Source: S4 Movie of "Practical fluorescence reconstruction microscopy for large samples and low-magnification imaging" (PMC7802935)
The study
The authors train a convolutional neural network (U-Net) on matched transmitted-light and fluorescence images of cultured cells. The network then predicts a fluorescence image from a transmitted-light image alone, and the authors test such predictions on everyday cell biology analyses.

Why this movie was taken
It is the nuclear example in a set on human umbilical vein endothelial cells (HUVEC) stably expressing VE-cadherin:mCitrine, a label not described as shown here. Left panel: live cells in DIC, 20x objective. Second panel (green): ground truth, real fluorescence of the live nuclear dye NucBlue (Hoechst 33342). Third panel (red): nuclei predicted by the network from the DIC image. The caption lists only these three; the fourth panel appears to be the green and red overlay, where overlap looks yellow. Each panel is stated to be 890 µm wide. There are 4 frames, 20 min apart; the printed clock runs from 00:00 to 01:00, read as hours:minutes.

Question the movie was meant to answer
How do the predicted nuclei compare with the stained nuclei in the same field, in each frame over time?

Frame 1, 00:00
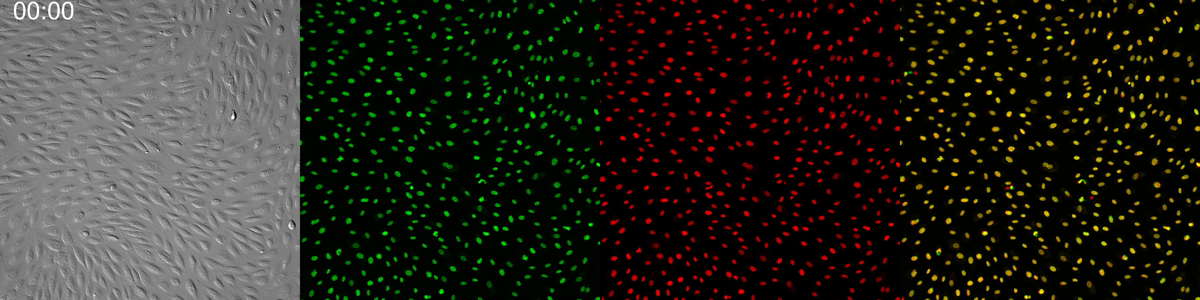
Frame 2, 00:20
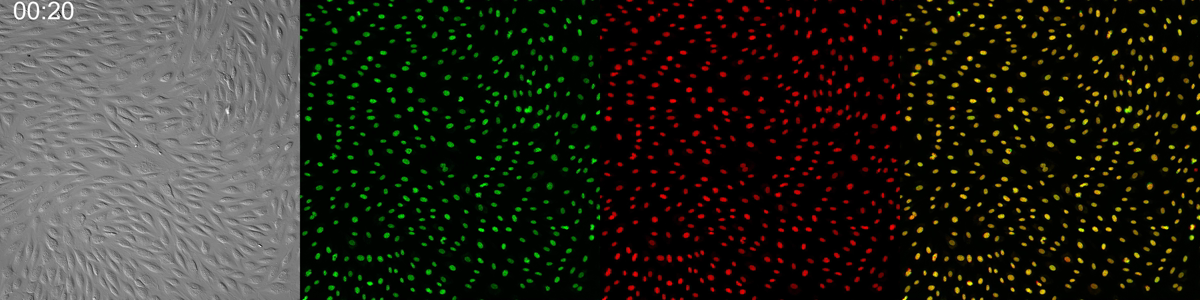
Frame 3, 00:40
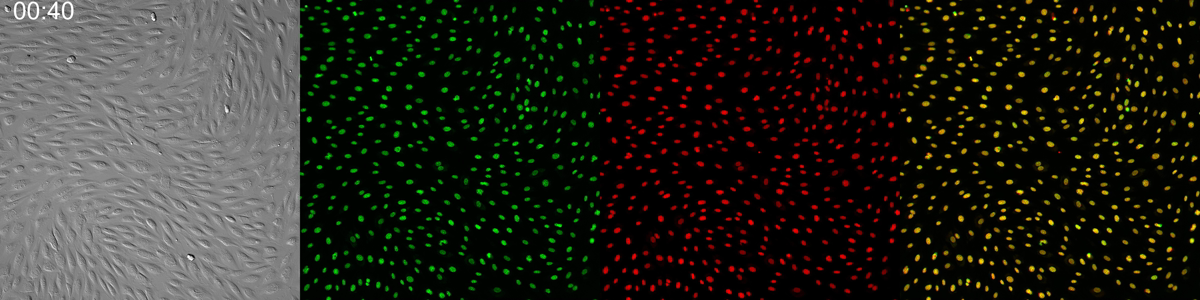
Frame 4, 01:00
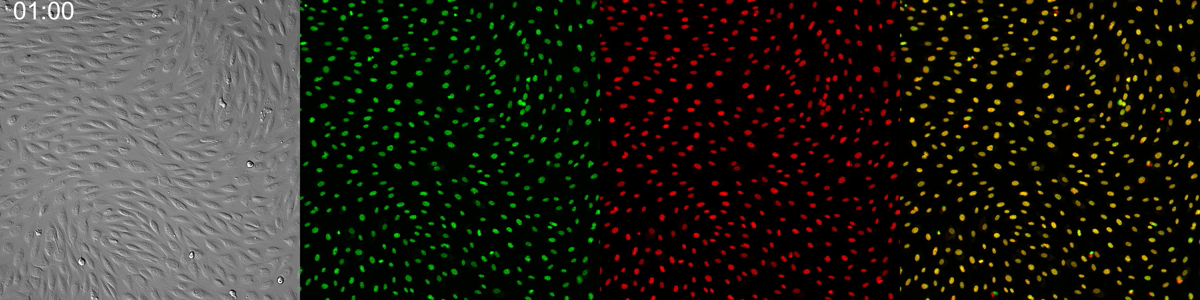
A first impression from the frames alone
Rounded, refractile and vesiculating cells become more common within one hour. Frames: refractile bodies rise from a few to about six at 00:40 and about eleven at 01:00. They are mixed: one divides, one contains a chromatin bar, one has a small stain-bright speck, and two sites break into vesicle-like clusters. A confluent endothelial sheet would not be expected to change this fast without disturbance. Knowledge: Hoechst with UV or violet excitation can damage DNA and stress cells. Inference: dye or light stress, a burst of mitosis, or cells settling from the medium could each contribute. If the dye is responsible, the ground-truth label changes the population used to test the network.

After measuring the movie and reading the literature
More rounded and dying cells, mixed origins
In one field of triple-labelled blood-vessel lining cells, clearly rounded bodies go from about 2 to about 10 over four images; they look like a mix of dividing, dying-looking and unexplained bodies, the cause cannot be tested, and the paper disagrees with itself about whether one hour or three hours passed.

The proposed cause could not be tested: no undyed or unexposed field, no longer baseline and no death marker is available among the files opened. What remains is a small change in one field.

Rounded bodies do increase. An automatic cut-off gives 4, 3, 6 and 10. Six of the thirteen detections in frames 1-3 are edges of spindle cells; after removing them the series is 2, 1, 4, 10, of which two at frame 4 are cut by the border. Counting two weak bodies in frame 1 makes it 4 against 10, p 0.09. The dip at frame 2 and persistence of some bodies mean chance is a serious rival.

Of 12 inspected frame-4 sites, one is a probable metaphase, one follows a rounded-to-vesicular course with a compact chromatin dot, one is a vesicle cluster, three have no evident nucleus there before, four are long-lived compact bodies and two near the edge are unclassified. One complete division is followed, at (70,58) in frames 2-4, and it is the event in S6 Movie. So the mixture is seen; its increase is unexplained. A mitotic burst is unlikely, and settling is possible but unproved because nuclear linking failed for 37-48 nuclei per step.

Several measurements speak against sheet-wide damage. Nuclei number 415-425 throughout and Hoechst brightness is flat. Cells still move 9-11 um per frame. Dark gaps are visible at the right, but their measured area rises, stays or falls depending on the cut-off.

S3, S4 and S5 show the same DIC frames, so they are not controls, but they reveal three labels in the same cells. Methods gives SiR-actin at 10 uM, a dye toxic to HeLa but not MCF-7. Its signal rises about 1.5-fold across the whole field, which could be uptake or display gain. Hoechst is therefore not singled out.

The time base is uncertain: 20 min in captions and clock, 60 min per frame for HUVEC in Methods. The single bracketed division cannot decide.

The paper already calls Hoechst illumination cytotoxic and excludes visibly blebbing or apoptotic data from training. Figs 1, 4, 5, 6 and S8 do not mention rounded cells. New here is only that the display movie holds a few such-looking cells, with unknown role in training. This is an ordinary, weakly supported case of a known kind.

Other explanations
Overlapping causes, so they need not sum to 100.
(1) Chance or normal fluctuation, about 35%. For: one field, four frames, p 0.09 for 10 v 4, dip at frame 2. Against: late rise at every cut-off.
(2) Settling or passing dead cells as main source of the frame-4 jump, about 25%. For: 3 of 12 sites lack an evident precursor. Against: 37-48 nuclei were unmatched in each linking step, so absence of a precursor is not proved; cells could crawl in.
(3) SiR-actin toxicity as main driver, about 15%. For: Methods states 10 uM; sub-micromolar toxicity in HeLa; median signal 44, 54, 62, 69. Against: not toxic to MCF-7; the rise is about 1.5-fold at the 5th, 50th and 95th percentiles, so it is field-wide and could be display gain; VE-cadherin also rose early (24 to 29); dose may be a misprint.
(4) Hoechst with UV/violet light alone, about 12%. For: the paper calls the illumination cytotoxic. Against: three labels are in the same cells; Hoechst signal is flat; no control.
(5) Burst of mitosis, about 7%. Against: 1 of 12 frame-4 sites.
(6) Display or focus artefact for the bodies, under 5%. Against: stable DIC contrast; most bodies matched in fluorescence.

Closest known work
Nearest: PMC7802935 (source, opened in parts): same field, names Hoechst-light toxicity and a blebbing/apoptosis exclusion rule; does not count bodies here. Left as new: only that this display movie contains a few such-looking cells, and the timing conflict. PMC11468280 (opened passages): Hoechst at 57 nM inhibits proliferation, phototoxicity not excluded at higher-power objectives; other cells, days. PMC12684325 (opened passages): SiR-actin toxic to HeLa, not MCF-7, slows wound closure; not endothelial. PMC3511387 (opened passages): 100 nM jasplakinolide alters endothelial-progenitor actin in 1 h, yet apoptosis was similar to DMSO with VEGF, which counts against a fast actin-drug death; parent compound. PMC8475594 (opened passages): HUVEC monolayer speed, no number obtained. PMC5962532, PMC11567556: search openings only.

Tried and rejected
Nuclear linking to prove outside origin: 37-48 interior nuclei unmatched per step, too poor. Gap area as sheet breakdown: direction depends on cut-off. Small bright Hoechst objects as death marker: 0, 1, 2, 4, but these include the (70,58) metaphase and the (81,261) probable metaphase. Raw detector counts: 6 of the first 13 detections in frames 1-3 are spindle-cell edges. SiR rise as proof of uptake: field-wide scaling, display gain not excluded. Searches for HUVEC mitosis duration, speed and baseline shedding gave no usable number. First draft said two divisions were each rounded in one frame; only one is bracketed on both sides, so this was narrowed.

